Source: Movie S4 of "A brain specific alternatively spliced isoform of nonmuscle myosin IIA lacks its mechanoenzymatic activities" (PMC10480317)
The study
The authors describe NM IIA2, a form of nonmuscle myosin IIA with 21 extra amino acids in loop 2, near the actin-binding region of the motor domain. They make human myosins in the baculovirus/Sf9 insect cell system, purify them, and compare NM IIA2 with the form lacking the insert, NM IIA0.

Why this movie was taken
It is one of a set of in vitro motility assays; there are no cells. Purified full-length NM IIA2 is attached to a nitrocellulose-coated coverslip, its regulatory light chains are phosphorylated by myosin light chain kinase, and actin filaments are added in buffer with 1 mM ATP at 30 °C. Red is actin labelled with rhodamine-phalloidin; the myosin is not labelled. Single panel, total internal reflection fluorescence microscopy. The methods give 1 or 5 s between images; the printed clock runs from 00:00 to 00:50, apparently minutes:seconds. Scale bar 10 µm. Companion movies show NM IIA0, shorter myosin fragments (HMM) and mixtures.

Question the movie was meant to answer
How do actin filaments behave over time on a surface coated with NM IIA2?

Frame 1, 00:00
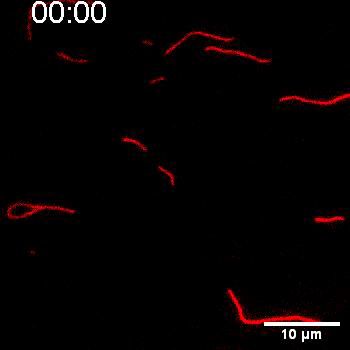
This is a motor system reduced to its essentials: full-length NM IIA2 fixed to nitrocellulose, actin filaments above it, and ATP as fuel. Phosphorylation of the regulatory light chains relieves autoinhibition, letting the heads cycle: ATP releases a head from actin, hydrolysis re-primes it, and rebinding with phosphate release drives the power stroke. Because myosin II steps toward the barbed end, anchored heads should propel each filament pointed end first. Only actin is labelled, so motor activity must be read from filament movement. The 21-residue insert lies in loop 2, a contact region that in other myosins tunes actin affinity and kinetics; the assay asks whether heads carrying it move actin, merely hold it, or let it go.

At the start, sparse filaments from about 1 to 14 µm long lie in sharp focus within the thin TIRF layer, so they are probably tethered by myosin along their length. One long filament turns sharply and another appears folded into a loop with a tail. Phalloidin-actin is stiff over roughly this length scale, so such bends suggest surface attachments hold them, whether active heads or inactive ones acting as pins. A single image cannot separate gliding from static binding, nor reveal filament polarity.

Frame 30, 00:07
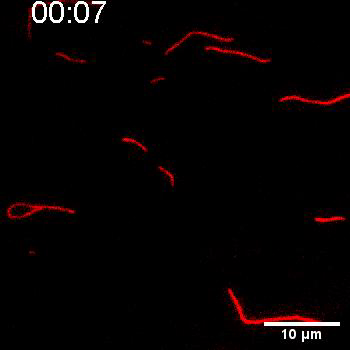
The surface is holding actin without visibly transporting it. Over these 7 s every filament keeps its place and shape, including the sharp bend and the folded loop, and any end displacement is at most about 0.2 µm, within the uncertainty of the faint ends. In other studies, phosphorylated NM IIA glides actin at roughly 0.1 to 0.3 µm/s, which would give 0.7 to 2 µm here if the clock reads minutes and seconds.

No filament leaves the surface, and free ends do not visibly swing, so attachments probably sit close together along each filament, including near its ends. This favours the earlier idea that surface contacts maintain the bends. NM IIA2 heads may be holding actin in strongly bound states or through a weak electrostatic tether at the altered loop 2, without productive strokes. Inactive heads acting as pins, or incomplete light-chain phosphorylation, would look the same, so this movie alone cannot assign the stalling to the insert.

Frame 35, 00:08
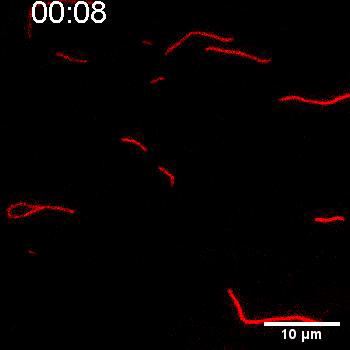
The NM IIA2 surface still holds its actin in place, with no visible transport in this one second. Every filament keeps its position, and the sharp bend and folded loop persist. Slight differences in curvature, such as along the short arm of the sharply bent filament, are no larger than image flicker and don't count as strokes. Gliding at the speeds reported for phosphorylated NM IIA would cover only about 0.1 to 0.3 µm in this time, so the interval adds little to the stronger 7 s evidence.

It does say something about tethering. Given the known stiffness of phalloidin-actin, a free end 3 to 4 µm long should swing by roughly a micrometre, whereas one under 1 µm would wander only about 0.1 µm. The steady ends therefore suggest attachments within about a micrometre of each tip, though whether cycling or inactive heads provide them remains unresolved.

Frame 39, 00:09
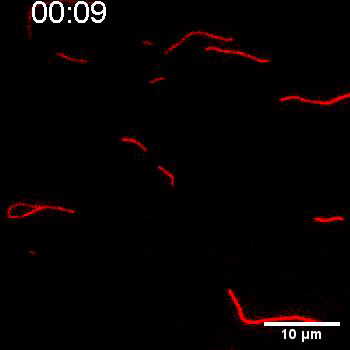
The NM IIA2 surface still holds actin without visibly moving it. Over this second the long filaments keep their paths, and the slight shifts at the ends of the short ones, no more than about 0.2 µm, are within image flicker. Over the 9 s from the start, gliding at the speeds reported for phosphorylated NM IIA would have covered about 1 to 3 µm, so the case against gliding at those speeds grows slightly stronger. Much slower creep remains possible.

The persistent sharp bend shows that the hold carries load. From the known stiffness of phalloidin-actin, a turn of about 65° within a micrometre should store roughly 10 to 20 kT, so the filament would spring straighter if its anchors released together. Individual heads could still detach and rebind unseen while their neighbours hold, so a steady shape doesn't prove that every head is locked on.

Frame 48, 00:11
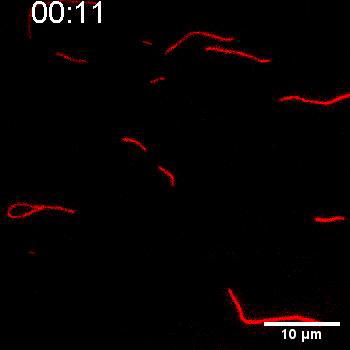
The NM IIA2 surface is still holding actin in place, with no visible transport over these 2 s. The sharp bend, the loop and the gentler curves all persist. The faint ends shift by about 0.2 µm or less, with no consistent advance of one end and retreat of the other as gliding would give, so this is probably flicker.

The hold does not depend visibly on filament length, because the shortest filaments, about 1 to 2 µm, stay as still as the longest. If only rare inactive heads were pinning actin, short filaments would often miss them and some should glide or diffuse away. Their stillness therefore makes sparse pins less likely and favours dense attachment, either by NM IIA2 heads in general or by many inactive ones. The sample is small, and short filaments that were not held may have left before recording, so the nature of the bound state remains open.

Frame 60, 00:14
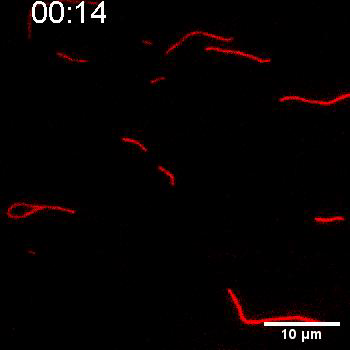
The NM IIA2 surface is still holding its actin in place. Over these 3 s every filament, short or long, keeps its path, and the end shifts of about 0.2 µm or less look like flicker, since they show no steady direction. Gliding at the speeds reported for phosphorylated NM IIA would have covered about 0.3 to 0.9 µm. Together with the earlier intervals, the absence of any accumulating shift over 14 s puts net transport at no more than roughly 0.02 to 0.03 µm/s. Single strokes of several nanometres would be invisible here.

Simple rigor is not the obvious explanation for the hold. In other myosin II systems, 1 mM ATP quickly releases nucleotide-free heads from actin, so intact heads that hold strongly would more likely be ADP-bound. Damaged heads that no longer respond to ATP, or a weak tether through loop 2, remain possible, and filament stillness cannot tell these apart.

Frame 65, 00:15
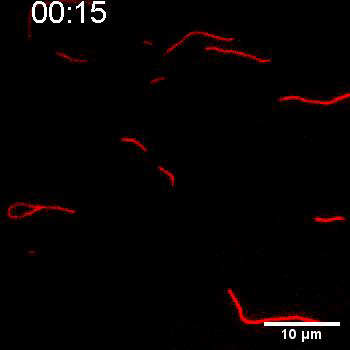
The NM IIA2 surface is still holding its actin in place, with no visible transport in this second. Every filament keeps its path, and the small differences at faint ends are within flicker.

The held filaments also show no sign of being pushed against their anchors. On surfaces where active myosins work against pinned sites, actin often buckles, spirals or breaks, yet here no new bend or gap has appeared and the folded loop has neither tightened nor opened. From the known stiffness of phalloidin-actin, an unsupported span of 1 µm should buckle under about 0.7 pN, less than a single myosin II head's typical stroke force. Sustained strokes against widely spaced pins are therefore unlikely. If attachments are only a few hundred nanometres apart, however, several piconewtons could be borne without visible buckling, so heads may be straining against one another unseen.

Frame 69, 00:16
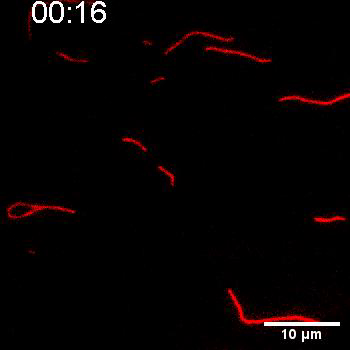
The NM IIA2 surface is still holding its actin in place, with no visible transport in this second. The sharp bend, the folded loop and the neighbouring long filaments keep their paths, and the small differences at the ends stay within about 0.2 µm. The faintest piece dims by about 15% but remains where it was, while the other short pieces do not dim, so this is more likely flicker than release from the surface.

How the motor sits on the glass is another possible cause of the stalling. Full-length NM IIA has a long tail and can assemble into bipolar filaments at low salt, so its heads could be presented in opposing or constrained orientations, unlike those of the shorter HMM fragments. The companion movies weaken this idea: filaments on HMM IIA2 also stay put, although that fragment lacks most of the tail, and filaments on full-length NM IIA0 glide. Full-length geometry alone therefore probably does not explain the stall.

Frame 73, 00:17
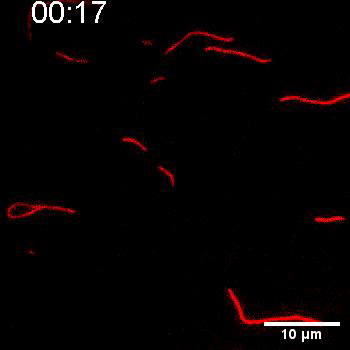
The NM IIA2 surface is still holding its actin in place, with no visible transport in this second. The filaments keep their paths, and small end differences of about 0.2 µm or less stay within flicker. The faintest piece, which dimmed a second ago, is bright again in the same place, supporting flicker over release.

The persistence of the shortest pieces also bears on how many heads must be holding. In other studies, NM IIA has a low duty ratio, about a quarter of that of NM IIB (PMC5829915), with each cycling head strongly bound for only a small part of its ATPase cycle. If NM IIA2 cycled that way, a filament of about 1 µm would need many heads in reach to avoid moments with none attached, and those heads should also make it glide. Holding without gliding therefore fits better with heads that stay bound unusually long, non-cycling heads, or a weak tether that survives between strokes. This movie cannot choose among them.

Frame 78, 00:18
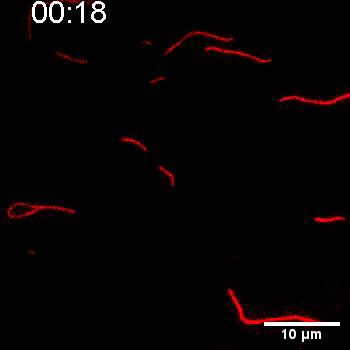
The NM IIA2 surface is still holding its actin in place, with no visible transport in this second. The wavy long filaments keep their curves, and their ends shift by no more than about 0.2 µm, within flicker.

The lack of lengthwise jitter says something about the type of bond. A purely weak tether, such as an electrostatic contact through loop 2 that breaks and reforms rapidly, can keep actin near the surface yet let it slide back and forth along its axis. An unattached 2 µm filament would diffuse roughly a micrometre lengthwise in a second, but the short filaments here stay put from image to image. Weak tethering alone is therefore less likely, unless many contacts add enough drag to stop visible sliding. Long-lived strong binding, by ADP-bound or non-cycling heads, fits more simply, but the movie does not show which, or whether the insert causes it.

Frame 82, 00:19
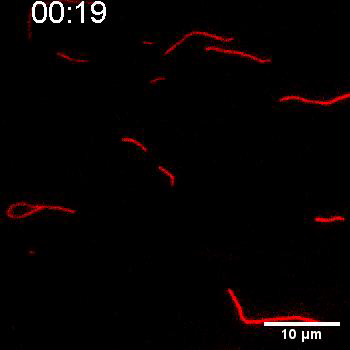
The NM IIA2 surface is still holding its actin in place, with no visible transport in this second. The loop looks slightly rounder and the shortest pieces tilt a little, but these differences are about 0.2 µm or less, within flicker.

A short filament of about 3 µm still carries a turn of roughly 50° near one end, so the last arm, only about 1 µm long, must itself be anchored. From the known stiffness of phalloidin-actin, keeping that arm from springing straight takes only a few tenths of a piconewton, less than one strongly bound myosin head can usually bear. The earlier point that the hold carries load therefore stands, but the load is small: persistent bends show that attachments last for seconds, not that they are especially strong. One or a few long-lived bonds on the arm would do, and stillness alone cannot identify their nucleotide state.

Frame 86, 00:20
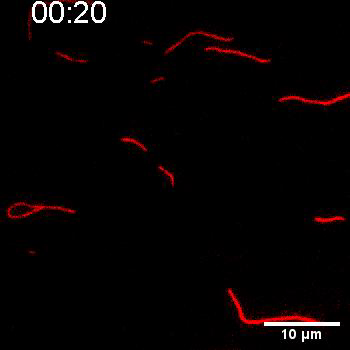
The NM IIA2 surface is still holding its actin in place, with no visible transport in this second. The bend near the end of the 3 µm filament looks rounder than a moment ago, but the contour shifts by only about 0.2 µm, within flicker. The arm is still turned, so it probably remains anchored, although its exact curvature, and thus the small force estimated for it, is uncertain.

Over 20 s, gliding at the speeds reported for phosphorylated NM IIA would have carried actin about 2 to 6 µm, at least the full length of the shortest filaments, yet these remain where they began. With no accumulating shift beyond about 0.2 to 0.3 µm, net transport is now limited to roughly 0.01 to 0.02 µm/s. If intact heads provide this hold, NM IIA2 would be acting here more like an actin anchor than a transporter, but inactive heads could still do the same.

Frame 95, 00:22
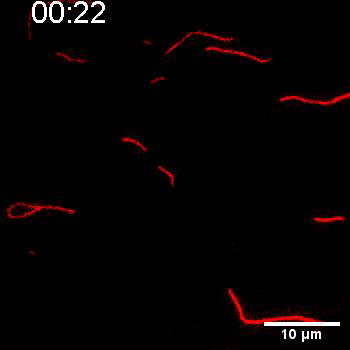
The NM IIA2 surface is still holding its actin in place, with no visible transport over these 2 s. The turn near the end of the 3 µm filament, which looked rounder at 00:20, is sharp again, so that rounding was flicker and the short arm has probably stayed anchored throughout.

No filament has left the surface and none has landed. About a dozen filaments held for 22 s without a release put the escape rate of a whole filament below roughly one per 90 s. That does not give the lifetime of a single bond, because many heads can share a filament and rebind before it drifts off. The shortest pieces, with the fewest heads in reach, are the most informative, and they too remain. The lack of arrivals probably means little free actin is left above the surface, so the movie says nothing about how readily NM IIA2 captures new filaments.

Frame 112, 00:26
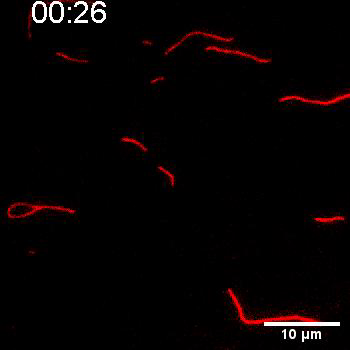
The NM IIA2 surface is still holding its actin in place, with no visible transport over these 4 s. The bends, the loop and the shortest pieces all remain. A faint filament of about 4 µm looks smoother, but its path shifts by only about 0.2 to 0.3 µm, with no lengthwise advance, so this is probably flicker.

In other studies, NM IIA heads working on plentiful actin complete a cycle in several seconds. At that rate, heads near these filaments would have had time for several cycles in the 26 s so far, and many heads sharing a filament should have produced visible net movement. Either most NM IIA2 heads here are not stroking productively, or bound neighbours resist their strokes. Stillness does not show that ATP hydrolysis has stopped, since heads could use ATP without moving actin. A separate ATPase measurement would be needed to distinguish inactive heads from working heads that cannot transport actin.

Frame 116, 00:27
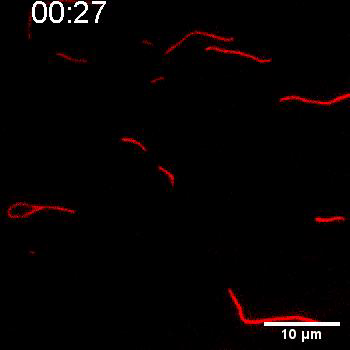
The NM IIA2 surface is still holding its actin in place, with no visible transport in this second. The roughly 4 µm filament beside the sharply bent one seems to retreat slightly at one end, but by only 0.2 µm or less and without a clear matching advance at the other, so this does not amount to gliding. The sharp bend and the loop persist. Several filaments look fainter or thinner but keep their paths, so this is more likely flicker than release.

A related myosin offers a useful comparison. In other studies, HMM of NM IIB2, which also carries a 21-residue insert in loop 2, did not propel actin and showed little or no actin-activated ATPase even when its light chains were phosphorylated. NM IIA2 may be uncoupled from transport in a similar way, which makes an insert effect plausible, but this movie cannot show whether its ATPase is also low.

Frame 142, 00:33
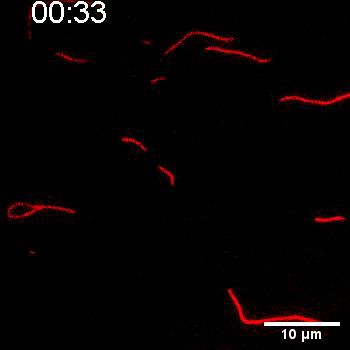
The NM IIA2 surface is still holding its actin in place, with no visible transport over these 6 s, when gliding at speeds reported for phosphorylated NM IIA would have covered about 0.6 to 2 µm. The sharp bend, the loop and the turned arm of the 3 µm filament all persist, and end differences stay within flicker. With no accumulating shift over 33 s, net transport is now limited to about 0.01 µm/s or less.

The hold also looks the same now as at the start. Progressive light damage or ATP depletion during recording should have slowed moving filaments, but none was moving to begin with, so whatever stalls transport was already in place. A companion movie suggests that the hold resists active motors: on a 1:1 mixture with NM IIA0, filaments show only slight bending and shifts of at most about 0.4 µm in 50 s, although NM IIA0 alone moves them micrometres. Strongly bound NM IIA2 heads would brake actin in this way; a weak tether probably would not.

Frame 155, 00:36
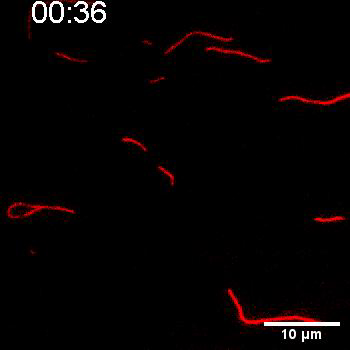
The NM IIA2 surface is still holding its actin in place, with no visible transport over these 3 s. Long and short filaments keep their paths, and end differences of about 0.2 µm or less come and go without direction.

The held shapes may record forces that acted before filming. The loop's rounded end turns back with a radius of roughly 0.8 µm, which, from the known stiffness of phalloidin-actin, should store about 35 kT. Thermal bending would rarely produce that, so flow while actin was added, or myosin strokes before the surface stalled, probably helped fold the filament. Flow is the simpler guess, with the filament captured and kept in its distorted shape. If strokes did it, the heads were once active, so the point at 00:33 needs a limit: stillness from the first frame argues against failure during recording, but not against ATP loss or head damage before it.

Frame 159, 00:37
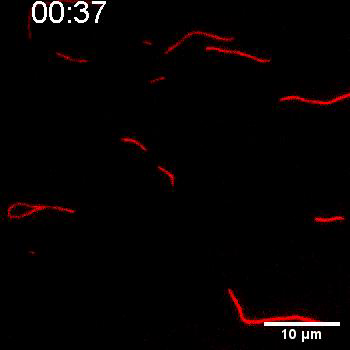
The NM IIA2 surface is still holding its actin in place, with no visible transport in this second. The turned arm of the 3 µm filament looks rounder again, as it did at 00:20, but it has not swung away. The short, straight filament beyond the sharply bent one shifts by only about 0.2 µm at an end, within flicker.

About a dozen filaments have now stayed bound for 37 s, lowering the likely upper limit on whole-filament escape to roughly one per 150 s. In other studies, ordinary NM IIA heads release ADP from actin about once or twice a second, so no single ADP-bound head would normally last this long. If such heads provide the hold, they must either be replacing one another without net strokes, or release ADP much more slowly than usual, perhaps because mechanical strain resists release. Inactive heads would need neither, and the movie cannot exclude them.

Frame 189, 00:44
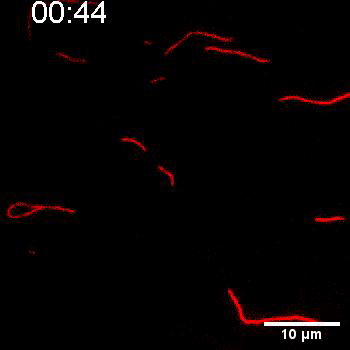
The NM IIA2 surface is still holding its actin in place, with no visible transport over these 7 s, when gliding at speeds reported for phosphorylated NM IIA would have covered about 0.7 to 2 µm. The faint filament of about 4 µm seems to shorten by about 0.2 µm at both ends. Gliding would instead advance one end as the other retreats, and phalloidin suppresses depolymerisation, so this is more likely dimming of its weakly visible tips.

No filament makes a brief run and then stops, and none slips back. Where active heads pull against others that act as brakes, motion often becomes stop-and-go as the balance between them fluctuates. The steady stall here, in filaments of every length, therefore argues against a finely balanced tug-of-war. Either resistance greatly exceeds drive, or few heads are stroking productively. Runs shorter than about 0.2 µm would escape notice.

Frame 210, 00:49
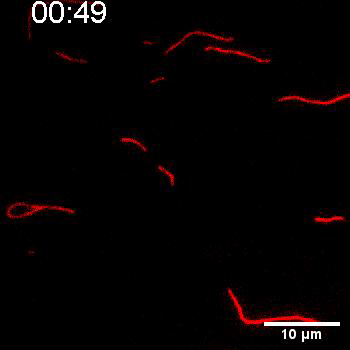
The NM IIA2 surface is still holding its actin in place, with no visible transport over these 5 s. The faint 4 µm filament regains about 0.2 µm at one end, supporting the earlier reading that its apparent shortening was dimming. The sharp bend, the loop and the shortest pieces all persist.

Over 49 s, gliding at speeds reported for phosphorylated NM IIA would have covered about 5 to 15 µm; here the fitted drift of every filament measured along its length is below about 1 nm/s. This surface therefore binds actin stably without moving it. In the companion movie, full-length NM IIA0 does glide actin, with one short filament covering about 9 µm in 50 s, mostly at 0.1 to 0.3 µm/s. That makes the insert the likely cause, although a preparation difference is not excluded. In cells, where NM II isoforms can co-assemble into mixed filaments (shown in vitro for NM IIA with NM IIB, PMC5829915), such a form might add actin crosslinking or drag while its partners supply movement, but that is a guess.

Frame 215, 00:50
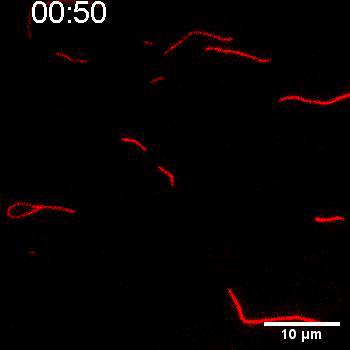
The NM IIA2 surface is still holding its actin in place when the recording ends, with no visible transport in this last second. One tip of the long filament beside the gently bent one flattens slightly, but by about 0.2 µm or less, within flicker. The loop, both sharp turns and the shortest pieces all persist.

Net transport of no more than about 1 nm/s corresponds to roughly one 5 nm myosin stroke every 5 s for a whole filament, however many heads lie beneath it. Productive strokes are therefore either very rare or almost fully cancelled by heads that stay bound. About a dozen filaments held for 50 s without a loss put whole-filament escape below roughly one per 200 s. The movie thus shows stable binding without transport, but it cannot show whether the heads still use ATP. Only comparison with surfaces lacking the insert can link the stall to loop 2.

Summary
Full-length NM IIA2 is fixed to the coverslip with its regulatory light chains phosphorylated, a state that normally lets the heads cycle on ATP, stroke and propel actin pointed end first. Only actin is labelled, so filament movement is the sole readout of motor activity. From 00:00 to 00:50 the surface holds about a dozen filaments, roughly 1 to 14 µm long, without visibly transporting them. None glides, leaves, lands or breaks. Sharp bends and a folded loop persist, and small differences at filament ends, about 0.2 µm, come and go without direction. Net transport is below about 1 nm/s, whereas phosphorylated NM IIA in other studies moves at roughly 100 to 300 nm/s and would have covered 5 to 15 µm. The stall is present from the first interval, so it did not develop during recording. Long-lived or non-cycling heads probably provide the hold, but filament stillness cannot identify their biochemical state.

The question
On this NM IIA2 surface, actin filaments stay bound and do not glide. For that descriptive question the movie's answer is clear: comparing 00:00 with 00:14, 00:33 and 00:50 shows the same filaments in the same places and shapes, including the shortest. The timescale assumes that the clock reads minutes and seconds; brief excursions of a tip below about 0.2 µm would be missed. The movie alone does not explain why transport is absent, but the companions narrow it. Full-length NM IIA0 glides actin, mostly at 0.1 to 0.3 µm/s in one tracked short filament, while HMM IIA2 also holds actin still. This points to the loop 2 insert rather than to full-length geometry. Inactive heads or incomplete phosphorylation in the NM IIA2 preparations remain possible, and ATPase and phosphorylation controls are needed to exclude them.

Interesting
1. The loop and sharp turns persist for 50 s, although actin's stiffness should straighten them. Surface bonds therefore bear small, sustained loads; this is fairly certain. Whether flow or earlier strokes folded the filaments is unknown. Filming from the moment actin is added would show this, and raising salt or ATP would test whether released filaments straighten.

2. Filaments of 1 to 2 µm stay bound without visible lengthwise diffusion. This suggests dense or long-lived attachments rather than a weak loop 2 tether; I am moderately confident. Varying myosin density and removing inactive heads by actin-ATP sedimentation, which in other work raises the moving fraction (PMC6494787), would test it, and single-molecule trapping could measure bond lifetimes.

3. No filament shows stop-and-go motion, buckling or breakage. A finely balanced tug-of-war is therefore unlikely, though closely spaced anchors could hide strain; confidence is moderate. In the companion 1:1 mixture with NM IIA0, filaments bend slightly or shift by up to about 0.4 µm but do not glide, so NM IIA2 probably brakes active motors. Titrating to smaller NM IIA2 fractions, with nanometre-scale tracking, would show how few such heads are enough.

